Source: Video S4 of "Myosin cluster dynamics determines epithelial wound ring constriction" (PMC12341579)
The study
The authors make round wounds, initially about 50 µm wide, in MDCK epithelial monolayers by removing small PDMS pillars, and study clusters of myosin in the actomyosin cable around the wound. Clusters moving along the wound perimeter are called tangential; those keeping a constant angular position are called radial.

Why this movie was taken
It belongs to the experiments in which a pulsed multiphoton laser cuts the cable at a cluster. Single panel, confocal fluorescence, living MDCK cells expressing MRLC-KO1 (myosin regulatory light chain) and E-cadherin-mNG (cell-cell junctions). The caption gives myosin as red and E-cadherin as green; in the frames cell outlines look red and the wound edge largely green, so the colours may be swapped. The black area is the wound. The printed clock (hh:mm:ss) runs from 00:00:00 to 00:04:00 over 114 frames, about 2 s apart on average. The moment and site of ablation are not marked in the frames supplied. Scale bar 10 µm.

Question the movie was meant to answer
How do the cable and wound edge behave before and after laser ablation at a myosin cluster?

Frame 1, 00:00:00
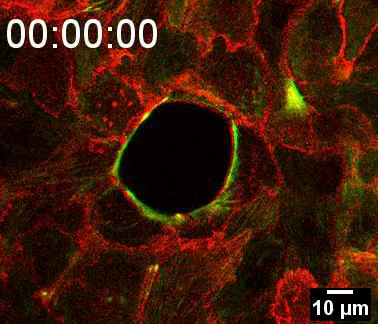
The MDCK epithelial sheet surrounds a gap and holds its free edge with a supracellular actomyosin cable. In each border cell, myosin II pulls on actin bundles along the wound margin, and E-cadherin junctions link these segments from cell to cell, so that contraction can work like a purse string. In MDCK wounds, lamellipodial crawling usually contributes to closure as well. MRLC reports where myosin is concentrated, not how hard it pulls. Cutting the cable at a cluster tests this: if the cluster carries tension, the severed ends should spring apart and the edge should relax outward within seconds, before any repair.

Here the ring is still open, about 45 µm across, and shows no obvious cut. I read the signal lining the wound as MRLC and the cell outlines as E-cadherin, since the stated colours appear swapped. Myosin is uneven: strong along both flanks and the lower margin, weak along the upper margin, with a dense thickening on the upper-left edge that could be a cluster. One still cannot tell whether it is tangential or radial. Next to the lower-right margin, myosin-bearing fibres fan into the cell body, probably anchoring the cable. The smooth edge, without clear lamellipodia in this plane, fits a cable under tension but does not prove it.

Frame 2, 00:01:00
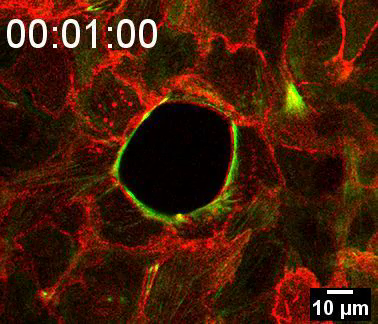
The cable held the wound edge in near mechanical balance over this minute. The gap kept its width and rounded, slightly angular outline to within about half a micrometre, and MRLC still lines both flanks and the lower margin without a new break. This fits a cable whose inward pull is largely offset by the surrounding cells, their substrate adhesions and drag, since MDCK gaps of this size usually close over much longer times. There is no outward relaxation, so I see no sign that the cable has been cut yet, though a small, quickly repaired cut between these frames can't be excluded.

The thickening on the upper-left edge stayed near the same angular position, between the same border cells. It is therefore not moving fast along the perimeter, but a minute is too short to call it radial: a slow tangential cluster could look the same. Its persistence suggests a stable myosin assembly rather than a brief pulse.

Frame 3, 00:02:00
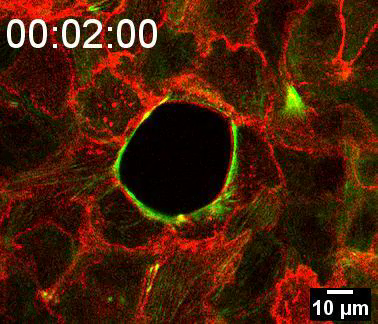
The cable is still in near balance two minutes in. The wound keeps its width and angular outline, MRLC lines both flanks without a new gap, and the fibres fanning into the cell beside the lower-right margin keep their arrangement. Between these time points there is no lasting recoil, so nothing yet shows how much tension the cable carries. Closure over a minute is too slow to detect.

The upper-left myosin assembly, however, has moved about half a micrometre along the border cell's free edge, toward that cell's upper junction. The cell's E-cadherin puncta, probably endosomes, barely move, so the myosin is shifting relative to the cell rather than being carried by it. The step is small, but it is larger than the shift in the first minute and leans toward a slow tangential cluster; another minute should show whether it continues. Both markers overlap there and at a small spot on the lower margin, so E-cadherin-rich membrane may lie against the cable at these sites.

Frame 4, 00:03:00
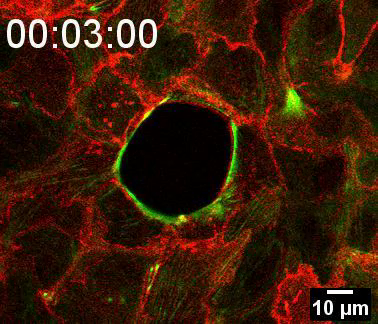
The cable still holds the wound margin in near balance at three minutes. The gap keeps its width and angular outline, and MRLC along both flanks and the lower margin shows no lasting break, so there is still no recoil from which to infer tension. A cut that barely moved the edge or resealed within the minute remains possible, since neighbouring segments and adhesions could share the load.

The upper-left myosin assembly keeps creeping along the margin in the same direction and now lies about 0.8 µm from its starting point, closer to the border cell's upper junction. The cell's E-cadherin puncta stay put, so this is movement within the cable, which strengthens the tangential reading. The motor activity of myosin or flow of the cable's actin could both drive it. E-cadherin and MRLC dim together across the sheet after brightening slightly in the previous minutes, which fits a small focus change better than junction loss or steady bleaching.

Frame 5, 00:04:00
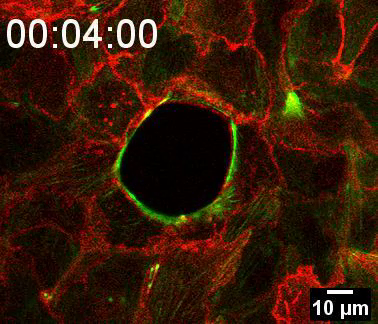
The wound margin stays in the same near balance at four minutes. Its width and outline are unchanged, and MRLC still lines both flanks and the lower margin, with the upper margin as weak as at the start. The minute-spaced frames show no lasting recoil or break. If a cluster was cut between them, neighbouring cable, adhesions and substrate probably held the edge while actomyosin reconnected. A failed cut would look the same, so these frames cannot measure tension.

The upper-left myosin assembly has now travelled about 1.3 µm along the border cell's free edge, always toward the upper junction. Steady one-way movement at a third to half a micrometre per minute, with the ring diameter constant, is what a slow tangential cluster would do.

Behind it, a second thin strand of MRLC and E-cadherin separates from the wound edge inside the border cell, while the cell's puncta hardly move. It may be a cortical bundle or membrane fold peeling away from the margin, though a small focus change could also reveal it.

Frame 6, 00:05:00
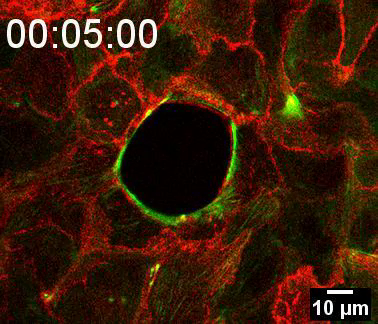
The wound margin is still in near mechanical balance. The gap keeps its width and angular outline, and MRLC still lines both flanks and the lower margin without a lasting break, so there is again no recoil from which to read cable tension.

The upper-left myosin assembly has advanced to about 1.9 µm from its starting point, closing in on the MRLC streak that belongs to the next cell beyond the upper junction. The streak itself stays in place, so the compact cluster is sliding along the border cell's own cable segment. The movement is slightly faster than at first and still in one direction, which makes a tangential cluster the better reading.

In the border cell, E-cadherin now traces a rounder outline where the inner strand leaves the wound edge, but most puncta stay put and the edge does not move. Junctions away from the wound also change in sharpness, so a small focus shift may contribute.

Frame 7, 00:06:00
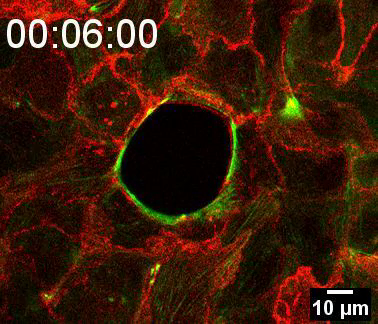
The actomyosin ring still holds the wound margin in near balance. The gap keeps its angular outline and has narrowed by well under a micrometre since the start, and MRLC shows no lasting break along the flanks or lower margin, so cable tension remains unmeasured. Without visible recoil or a marked cut, this interval may simply be resting behaviour before ablation.

The compact MRLC cluster at the upper-left margin has now moved about 2.6 µm along the border cell's edge in six minutes, and it has drawn up to the cell's upper junction, next to the neighbour's streak. Sustained one-way travel of roughly 0.4 µm per minute, slightly faster lately, identifies it as tangential here; a radial cluster would have kept its angle. Whether the junction will stop it cannot be told yet.

Away from the wound, the dense wedge of MRLC at the tip of a junction to the upper right keeps its shape and shifts by well under a micrometre. It is probably a stable actomyosin anchorage at a cell vertex, so the tissue behind the cable appears mechanically quiet.

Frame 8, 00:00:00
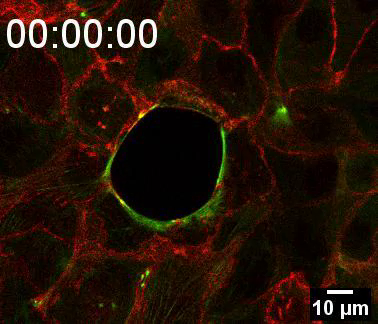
The clock restarts here, so this is probably a new acquisition. It may be the post-ablation series, which would make the earlier frames the resting baseline I suspected. The time lost in between is unknown, so any fast recoil could have happened unseen.

The actomyosin ring shows no clear release of tension. The whole field moves together by about 4 µm, including the MRLC wedge behind the cable and the E-cadherin puncta in the border cell, which means the sample was repositioned. Allowing for that, the wound keeps its width and height to within about a micrometre. The upper-left MRLC cluster is still unsevered and sits at the same angle on the ring as at six minutes, against the border cell's upper junction. Since it had been travelling at over half a micrometre per minute, either the pause between series was short or the junction has stalled it.

MRLC and E-cadherin both dim across the sheet, so focus, bleaching or new settings are likelier than myosin loss. A small dark break at the upper-right corner, between the right flank and the weak upper margin, is worth following, but a focus change could also produce it.

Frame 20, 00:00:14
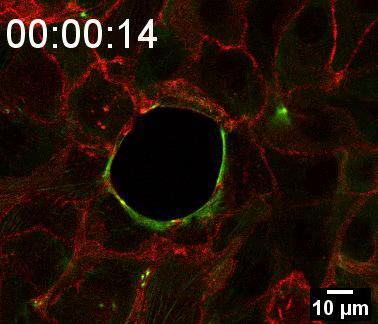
The laser has probably cut the actomyosin cable at the upper-left cluster, and the cable has recoiled locally. Between 00:00:01 and 00:00:02 the compact MRLC spot vanishes and the margin splits there. A gap of about 4 µm between the E-cadherin-rich ends is open by the first frame after the cut and widens to about 6.5 µm by 14 seconds. The ends retract in opposite directions along the wound edge, fastest at first, with the lower one still slowing. Bleaching alone would dim the spot without separating the ends, so this segment probably carried tension, with drag then slowing the recoil.

The edge dips outward by about 2.5 µm at the cut, where the border cell's rounded outline and upper junction now meet the wound, while the other flank and lower margin barely move. Junctions and adhesions probably confine the release, since the cell's E-cadherin puncta also stay put. MRLC has not visibly refilled the gap.

The earlier frames were therefore pre-ablation baseline, and the upper-right break I flagged has not widened. Because the target had been travelling along the perimeter, this fits the tangential-cluster movie, S4.

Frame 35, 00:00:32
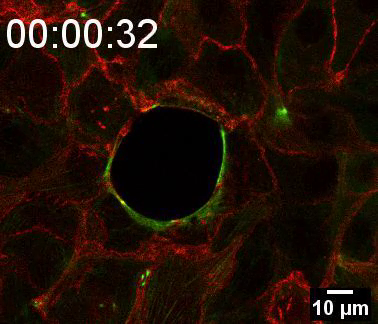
The cut ends of the cable are still relaxing, but slowly. The lower E-cadherin-rich end drifts almost another micrometre away from the cut before slowing to a near stop, and the outward dip spreads along the border cell's edge, while the gap between the E-cadherin-rich ends stays about 6-7 µm. Slow creep after the first jump fits a viscous release, with junctions, substrate adhesions and the border cells' own cortex taking up the load; the wound keeps its width and its opposite margin stays still.

MRLC has not refilled the gap. Instead it thins along the upper part of the lower strand, so the myosin-poor stretch lengthens beyond the gap itself. Slackened cable may be losing myosin, though the strand could also be leaving focus.

At the cut, the border cell's E-cadherin outline fades between the stubs, while the end of the lower stub looks thicker, as if slack membrane had bunched there. The wound margin remains sharply bounded and the cell's puncta stay in place, which argues against lysis.

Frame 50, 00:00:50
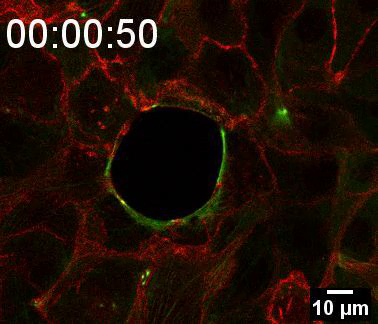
The cut cable has reached a new balance, with neither clear further recoil nor visible repair. The lower stub stopped retreating at about half a minute, the gap is about 7 µm, and MRLC has not bridged it by 50 seconds. The release was therefore fast in the first seconds and then crept for some tens of seconds. Junctions, adhesions and the border cells' remaining cortex probably now carry the load, since the wound keeps its width and the intact right flank and lower margin show no compensating MRLC build-up. New actin could already be assembling in the gap, because neither marker reports actin directly.

In the next border cell below, the left-flank cable segment is losing MRLC faster than the right flank, from near equality at the cut to about three quarters. Losing tension may let myosin leave that segment, though a local focus tilt is possible.

The lower stub's thickened, E-cadherin-rich end persists without growing. The cell's puncta are nearly stationary, so it shows no sign of lysis or of being dragged away from the cut.

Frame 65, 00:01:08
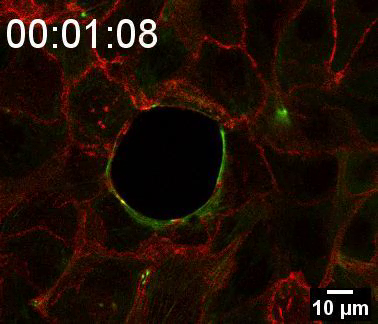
The cut cable stays near its new balance, and the lower stub may be starting to return. Its E-cadherin-rich end creeps a few tenths of a micrometre back toward the upper stub, the first reversal of its retreat, but the gap is still 6-7 µm and no MRLC bridge is clear by 68 seconds. The wound margin there stays sharply bounded and does not bulge farther outward, so the border cell's own cortex, with its junctions and adhesions, probably bears the local load. Any inward shift of the flanks is well under a micrometre, too small to count as resumed closure.

MRLC keeps falling in the left-flank segment of the cell below, to under two thirds of the right flank, while the lower margin holds its share. That makes general bleaching an insufficient explanation; the slackened side may be disassembling its cable, or it may be tilting out of focus. The border cell's puncta stay put, so the cell is not being dragged. Repair, if under way, may involve actin that these markers cannot show.

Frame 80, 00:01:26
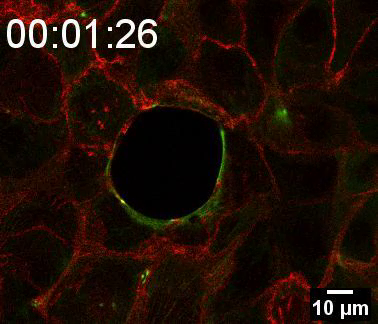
The border cell is slowly drawing its cut edge back together. The lower E-cadherin-rich end continues to creep toward the upper stub, by another few tenths of a micrometre, and the outward dip becomes slightly shallower. The wound keeps its width and the border cell's puncta stay put, so this is a local change of the free edge rather than resumed closure of the ring. Cortical tension or new actin under the membrane could drive it.

The 6-7 µm I gave earlier fits the space between the E-cadherin-rich ends. Distinct MRLC segments lie farther apart, roughly 15 µm or more, so a longer stretch of margin is poor in myosin, though recoil alone need not explain all of it.

A faint E-cadherin outline follows the margin between the ends, which fits intact membrane spanning the cut. A very thin MRLC line also begins to trace that margin in several frames, barely above the cell's background. It may be the first myosin on a rebuilt cortex, but it is too weak to call a cable. MRLC in the left-flank segment below keeps declining.

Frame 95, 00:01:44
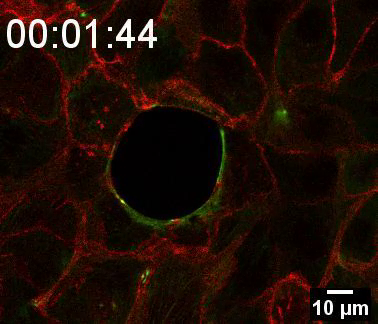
The border cell's edge is now clearly recovering along the wound margin. The lower E-cadherin-rich end has moved about a micrometre nearer to the upper stub in these 18 seconds, faster than before, and the dip at the cut keeps shallowing, while the wound stays about 44 µm wide. The cell may be taking up slack membrane as its cortex regains tension, although neither marker measures tension.

A thin MRLC strand overlapping E-cadherin lies just below that end. It has kept about the same strength relative to the right flank since the cut, so it is more likely a remnant of the original cable than newly returned myosin. Across the space between the ends, MRLC is still only a very thin, faint line, far short of a cable.

In the cell below, the left-flank segment has dropped to about half the MRLC of the right flank, although the lower margin has not. The border cell's E-cadherin puncta keep their places while varying in brightness, so the cell is neither dragged nor visibly damaged.

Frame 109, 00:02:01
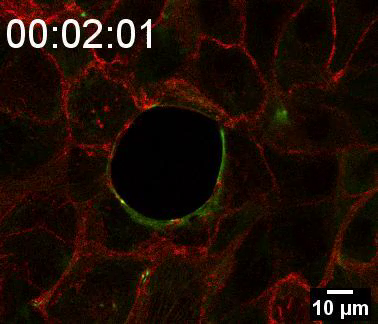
The border cell has undone most of its slow recoil by two minutes into this series. The lower E-cadherin-rich end has moved almost another micrometre toward the upper stub and is back about where it lay in the first frame after the cut. The dip beside it has shallowed by nearly a micrometre since about a minute. The original gap is not closed, because the instantaneous separation at the cut remains.

A faint, thin MRLC line now follows the free edge between the ends in successive frames. That would fit myosin being recruited onto newly assembled cortical actin, but it remains about a fifth of the right flank's strength and partly overlaps the cell's background.

The lower E-cadherin-rich end looks thinner and more evenly drawn along the margin, as bunched membrane smooths out. The left-flank segment below has fallen to about 40% of the right flank's MRLC, so myosin appears to leave the neighbouring segment while the cut edge recovers; local defocus could exaggerate this. The wound keeps its 44 µm width and the puncta stay put, so local repair is not yet pulling the whole edge inward.

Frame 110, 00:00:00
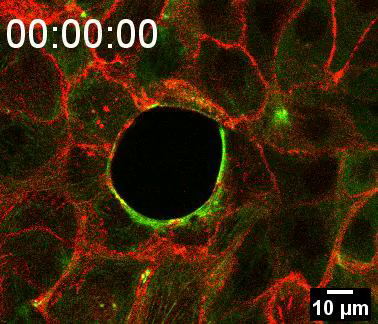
The cut edge is partly drawn together but its myosin cable is not repaired as the clock restarts for the second time, probably for a slower recovery series. The time elapsed since the last frame is unknown but looks short: the wound keeps its 43-45 µm width, the junctions and the border cell's puncta sit almost exactly where they were, and the lower E-cadherin-rich end has moved only a few tenths of a micrometre. The sample was not moved.

MRLC and E-cadherin both brighten at once across the sheet, far from the wound as well as beside it, which points to new imaging settings rather than myosin recruitment. Relative to the right flank, MRLC in the gap is still only about a quarter. The MRLC strand next to the lower E-cadherin-rich end is clearer in the stronger signal, but it was present all along. From there to the upper stub, the margin shows E-cadherin but little MRLC, so a continuous myosin cable has not re-formed. The left-flank segment below stays at about half the right flank's MRLC under the new settings, so its decline was not just general bleaching.

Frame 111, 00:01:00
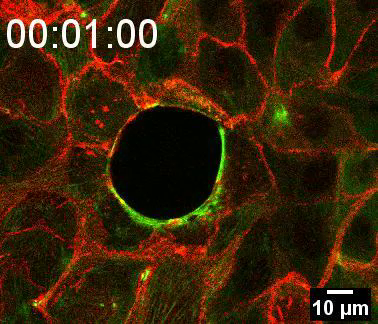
The border cell is probably starting to rebuild the cut cable along its free edge. The MRLC streak that overlaps E-cadherin beside the lower end now runs as a thinner, smoother line, reaching roughly 4-5 µm farther toward the upper stub. The elongated E-cadherin patch ahead of it sits about 2 µm closer to that stub, and the previously patchy margin between them is nearly continuous. Myosin is probably loading onto cortical actin reassembled under intact membrane, and drawing the edge taut could slide the patch along. Part of the crispness may be focus, since other junctions sharpen too, but focus alone would not easily shift the patch while the cell's puncta stay put.

Repair is still incomplete: the last stretch before the upper stub shows mainly E-cadherin, and MRLC stays far weaker than on the intact right flank. The wound remains about 44 µm wide, so the new segment is not measurably pulling it closed.

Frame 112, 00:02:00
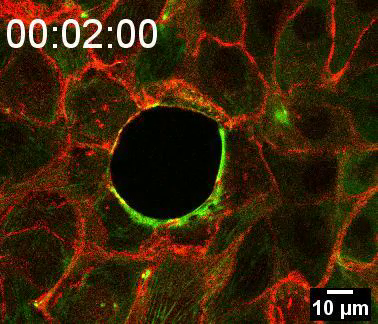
The border cell keeps rebuilding its severed segment, and the new line is now almost continuous. The E-cadherin patch that sat ahead of the MRLC streak has thinned into a smooth strand with some MRLC overlap. It runs from the cell's lower junction nearly to the upper stub, with a brighter spot about midway. This fits myosin loading onto actin rebuilt beneath intact membrane, with bunched membrane being smoothed out. The E-cadherin-rich stretch did not slide farther, but it kept nearly all of the shift toward the stub seen at one minute, so the edge seems to have been drawn along and held there.

Repair remains partial: MRLC between the old ends is a little over a third of the right flank and faint just before the stub. In the cell below, the left-flank segment has weakened further, to about 30% of the right flank. The wound stays about 44 µm wide and the border cell's E-cadherin puncta keep their places, so any restored tension is still balanced by adhesions and neighbours. The fibres in cells below the wound also look crisper, so focus may explain some of the line's sharpness.

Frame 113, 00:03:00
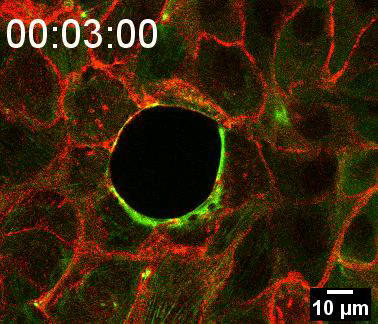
The border cell now appears to have closed its severed segment with a continuous thin line. MRLC and E-cadherin overlap from its lower junction, past the midway spot, almost to the upper stub, and the thick, E-cadherin-rich stretch near that stub has narrowed into a smooth arc. This fits myosin loading along rebuilt cortical actin while slack membrane is taken up. The smoother curve hints that the edge is regaining tension, but neither marker measures tension.

The new line remains much thinner and weaker in MRLC than the right flank, so the cell has restored continuity more than the cable's original strength. The wound stays about 44-45 µm wide and the border cell's E-cadherin puncta barely move, so any new pull is still balanced by adhesions and neighbours. Several distant junctions look softer while this edge looks sharper, so a focus shift or tilt could contribute.

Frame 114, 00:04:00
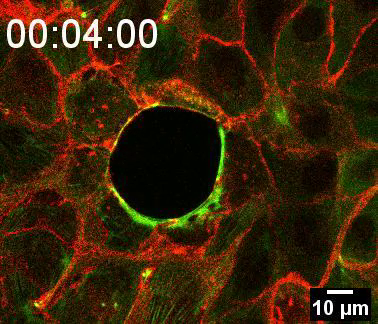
The border cell is probably still loading myosin onto its rebuilt segment. MRLC overlaps E-cadherin more evenly from the lower junction past the midway spot, so the line that was patchy in myosin a minute ago now reads as a nearly uniform strand. The last stretch before the upper stub remains mainly E-cadherin, so recovery still looks most advanced on the lower side. With continuity already restored, this step looks like strengthening rather than bridging, though MRLC stays well below the right flank.

The edge keeps its smooth arc, the wound stays about 44 µm wide and the cell's E-cadherin puncta hold their places, so added myosin has not produced measurable closure. Part of the MRLC gain may be optical: fine myosin fibres emerge in a cell behind the border cell while several junctions soften, which suggests the focal plane has moved slightly basally and could capture more of the cable.

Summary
MDCK border cells hold the wound edge with a myosin-rich cable, linked through junctions and probably balanced by adhesions and neighbouring cells. The clock restarts twice, giving three series separated by unknown gaps.

In the first series (00:00:00 to at least 00:06:00), the ring was in near balance at about 44 µm across, while the upper-left MRLC cluster travelled about 2.6 µm along one border cell's edge and drew up to its upper junction. In the second series, between 00:00:01 and 00:00:02, that cluster vanished and the cable ends separated. A gap of about 4 µm opened at once and widened to 6-7 µm; the lower end crept back until about 00:00:31, then reversed. By 00:02:01 it had recovered that slow recoil, with only a faint MRLC line across the cut. The next cable segment below meanwhile lost MRLC.

In the third series (00:00:00 to 00:04:00), the border cell restored a thin, continuous line where MRLC and E-cadherin overlap. MRLC there rose from about a quarter to about half of the right flank's level. It probably represents myosin loading onto rebuilt cortical actin. The wound remained about 43-45 µm wide, so repair produced no clear closure.

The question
Largely answered for this one cut. Before ablation the edge was steady while the cluster moved (first series). The fast separation from 00:00:02, followed by slower creep, shows that the targeted segment probably carried tension: bleaching alone would not part the ends or dip the edge outward. Release stayed local, the rest of the ring held, and the edge recovered first in shape (00:01:08 to 00:02:01) and then in myosin (third series).

The cut itself is inferred, because the frames do not mark it. The target's steady angular travel makes it a tangential cluster, so this is very probably S4; in the companion clip the targeted cluster kept its angle while the wound shrank. There is no matched cut away from a cluster, so this movie cannot say whether clusters carry extra tension, and two single clips cannot rank the two cluster types.

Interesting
1. The left-flank segment in the cell below the cut border cell lost MRLC relative to the right flank, from near equality to about 40% by 00:02:01 and about 30% in the third series, while the lower margin kept its share. Loss of tension may let myosin leave; a local focus tilt could mimic this, since E-cadherin dimmed there too. Moderate confidence in the observation, low in the cause. Test: z-stacks of actin and MRLC after cutting, with a bleach-only control.

2. The border cell's edge began to draw together before a clear MRLC line appeared. Actin or membrane tension may act before myosin returns. Low to moderate confidence, because weak MRLC is hard to separate from background and the settings change. Test: add actin and membrane markers, and inhibit formins or ROCK after cutting.

3. The cluster reached the border cell's upper junction and held the same ring angle across the first restart. The junction may have stalled it, or the pause between series was short. Low confidence. Test: follow uncut tangential clusters up to and beyond junctions.

